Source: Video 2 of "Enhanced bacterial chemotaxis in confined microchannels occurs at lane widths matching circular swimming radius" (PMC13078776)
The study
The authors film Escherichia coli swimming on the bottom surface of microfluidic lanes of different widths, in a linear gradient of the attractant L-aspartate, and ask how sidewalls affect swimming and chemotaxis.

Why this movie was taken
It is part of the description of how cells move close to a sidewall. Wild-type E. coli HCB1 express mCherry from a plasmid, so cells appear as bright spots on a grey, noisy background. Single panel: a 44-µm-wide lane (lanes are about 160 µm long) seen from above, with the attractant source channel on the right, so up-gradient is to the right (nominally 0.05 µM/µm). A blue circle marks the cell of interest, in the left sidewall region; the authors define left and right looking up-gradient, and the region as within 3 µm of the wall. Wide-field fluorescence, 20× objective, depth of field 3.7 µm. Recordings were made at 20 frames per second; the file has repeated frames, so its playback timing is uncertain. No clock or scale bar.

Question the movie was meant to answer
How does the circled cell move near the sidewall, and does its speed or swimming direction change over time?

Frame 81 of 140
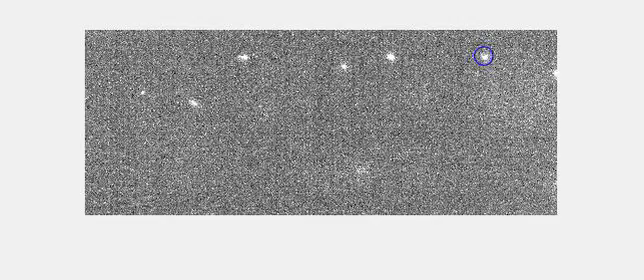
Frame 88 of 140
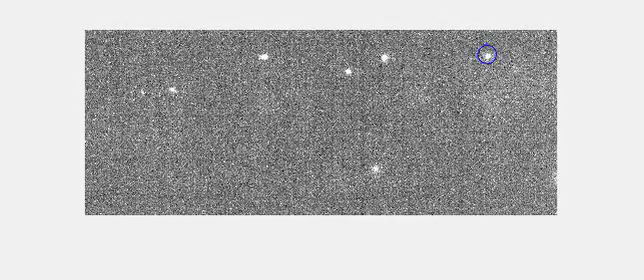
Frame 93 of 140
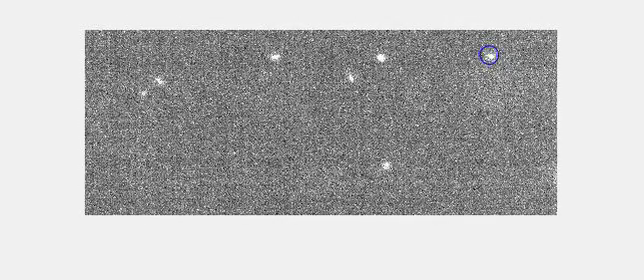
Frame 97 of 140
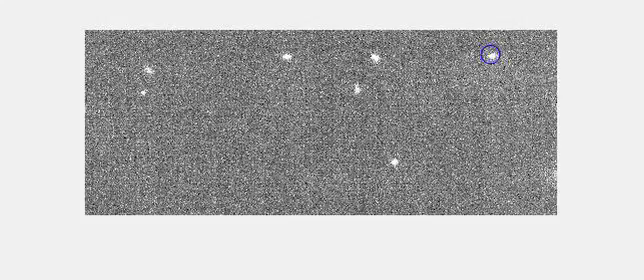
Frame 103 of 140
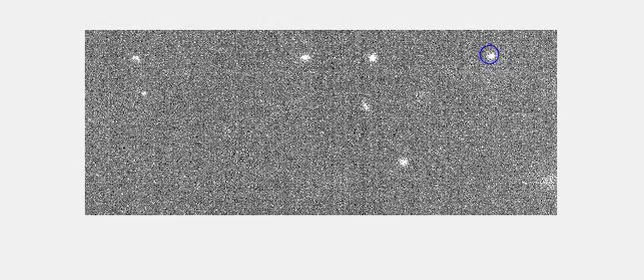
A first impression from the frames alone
Reversal along the wall passes smoothly through zero speed instead of switching in one step. Seen: after the circle changes style (about 78-80), the cell creeps up-gradient, stands still near 97-103, starts back by 108, and builds up step by step to a steady down-gradient run by about 120. It stays at the same wall distance with no visible U-turn. Established: at this scale a swimmer has no inertia, so speed follows thrust and drag immediately, and tumbles in open liquid are usually brief. Inference: a slow ramp through zero means the net thrust changed gradually. Flagella may have been recruited one by one to a bundle at the other pole, in a tug-of-war between opposed bundles, or a surface contact may have been released slowly. A single motor switch followed by prompt rebundling does not obviously predict this.

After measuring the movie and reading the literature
Wall-swimming bacterium reverses slowly, over about a second
One bacterium swimming at normal speed along a channel wall took about 0.9 seconds (0.5 by a second, noisier estimate) to slow down and move off backwards along the wall; slower wall cells in a second movie often turned equally gradually, but how the flagella do it was not seen.

What is not tested comes first. Flagella and cell poles are invisible in this movie, there is no cheY-deleted strain, and no real abrupt wall reversal was found to serve as a control; the abrupt case is simulated.

Escherichia coli swimming along a sidewall sometimes turns back. One circled cell does so slowly: 1 of 1 full-speed event. The file holds 79 distinct images among 140 frames, and the circle runs one image ahead of the cell, so I tracked the cell directly. It swam up-gradient at about 15 um/s, slowed to about 5.5 um/s near the moment the circle turns magenta, crossed zero about 0.5 s later, moved back at about 6 um/s and then at 16 um/s. Clear forward to clear backward motion takes 0.85 s, or 0.45-0.5 s by noisier estimates; a simulated one-step reversal never exceeded 0.25 s. A single step is rejected; a ramp and a staircase fit about equally. The cell stays within about half a micrometre of its wall track, but a flip in place is not excluded.

Repetition is partial. In Video 1, 15 isolated wall reversals, from about four or five mostly slow cells, could be timed. Ten lasted longer than a matched one-step reversal would; five did not. Turns away from walls are often slow as well, so the slowness is not shown to be a wall effect. The same circled cell also slowed earlier without reversing. Shared fluid motion may add some speed change: there are positive correlations between cells, although a bottom-wall cell hardly changes while the circled cell reverses.

The gradual change of net velocity is supported. The reader's mechanism, flagella recruited one by one or opposed bundles, is untested. An ordinary account exists: labelled flagella near a surface have been seen rolling from tail to head, re-bundling 0.6 and 0.9 s after the stop, about 0.5 s on average, without motor switching (PMC7326100). Re-bundling near surfaces is thus known not to be prompt. That study used crowded, jammed cells; what is left here is a speed curve for a sparse wild-type cell along a sidewall.

The source paper presents the movie as a large-angle tumble and plots angles, not the time course; its simulation uses a constant 0.2 s tumble. Whether the difference matters for drift is untested.

Overall: a real, modest kinetic detail in a single full-speed event, partly repeated in slower cells. Labelled flagella filmed during wall reversals would settle the mechanism.

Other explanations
1. Body flip or tight U-turn, partly out of plane: 0.17. For: 0.4 um y excursion at onset; body about 6 px; liquid-grown cells in PMC7326100 rotated. Against: no spot rounding resolved, but this test is weak.
2. Opposed bundles or flagella recruited one by one (first reader): 0.12. For: intermediate speeds of both signs. Against: no bundle is visible; ramp and steps fit equally.
3. Transient drag or adhesion: 0.12. For: same-direction slowing at 0.8-1.2 s; many Video 1 events are in slow cells. Against: adhesion alone cannot reverse motion.
4. Shared fluid motion: 0.07 as main cause. For: circled cell correlates with four other cells in the main movie (r 0.45, 0.72, 0.77, 0.80; few independent points); pooled Video 1 wall cells share covariance 3.1 um2/s2 (null SD 1.5, p=0.014), slow cells 14.3 (p=0.003). Against: this rests largely on one pair (without it slow cells p=0.33); mean pair r 0.005 in 243 pairs; a bottom-wall cell stays near 20 um/s at 2.6-3.1 s while the circled cell falls from about 0 to -15. A contribution of several um/s is not excluded.
5. Display artefact: rejected.

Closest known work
PMC7326100 (opened), nearest: cheY-deleted E. coli (parent HCB1) on swarm plates and in thin liquid layers, with labelled flagella. Same: stop, gradual movement of flagella from tail to head, reversal; about 0.5 s on average, examples 0.61 and 0.875 s. Left as new: a speed-time curve of a wild-type cell reversing along a microchannel sidewall at low density, with movement at intermediate speed on both sides of zero.
PMC7522084 (opened by passages): W3110 escape from sticking on soft agarose by 180-degree reversal without body turning; no slow ramp in the passages read.
PMC8092623 (opened by passages): U-turn fractions of E. coli in channels; no turn kinetics in the passages read.
PMC3917375, PMC8291660, PMC12173490: seen in search only, not opened.
PMC13078776: the source.

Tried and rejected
Duplicates as cause: removed, slow transition remains. Circle as tracker: leads by one image with an offset. One step: rejected by fit and matched simulation. Ramp over steps: not decidable. Body angle from spot shape: too noisy. Shared flow: not fully excluded. My first statement that no Video 1 event was as short as one step was too strong: with a matched null, 5 of 15 isolated events are compatible with one step. Video 1 tracks 5/6 and 3/38/47 swap identity at crossings, so the abrupt drop in track 6 at 8.4 s is not used. Off-wall direction changes (69 at 5 um/s) mix curved swimming with tumbles, often last 0.6 s or more too, and are no control; slowness is therefore not shown to be specific to walls.

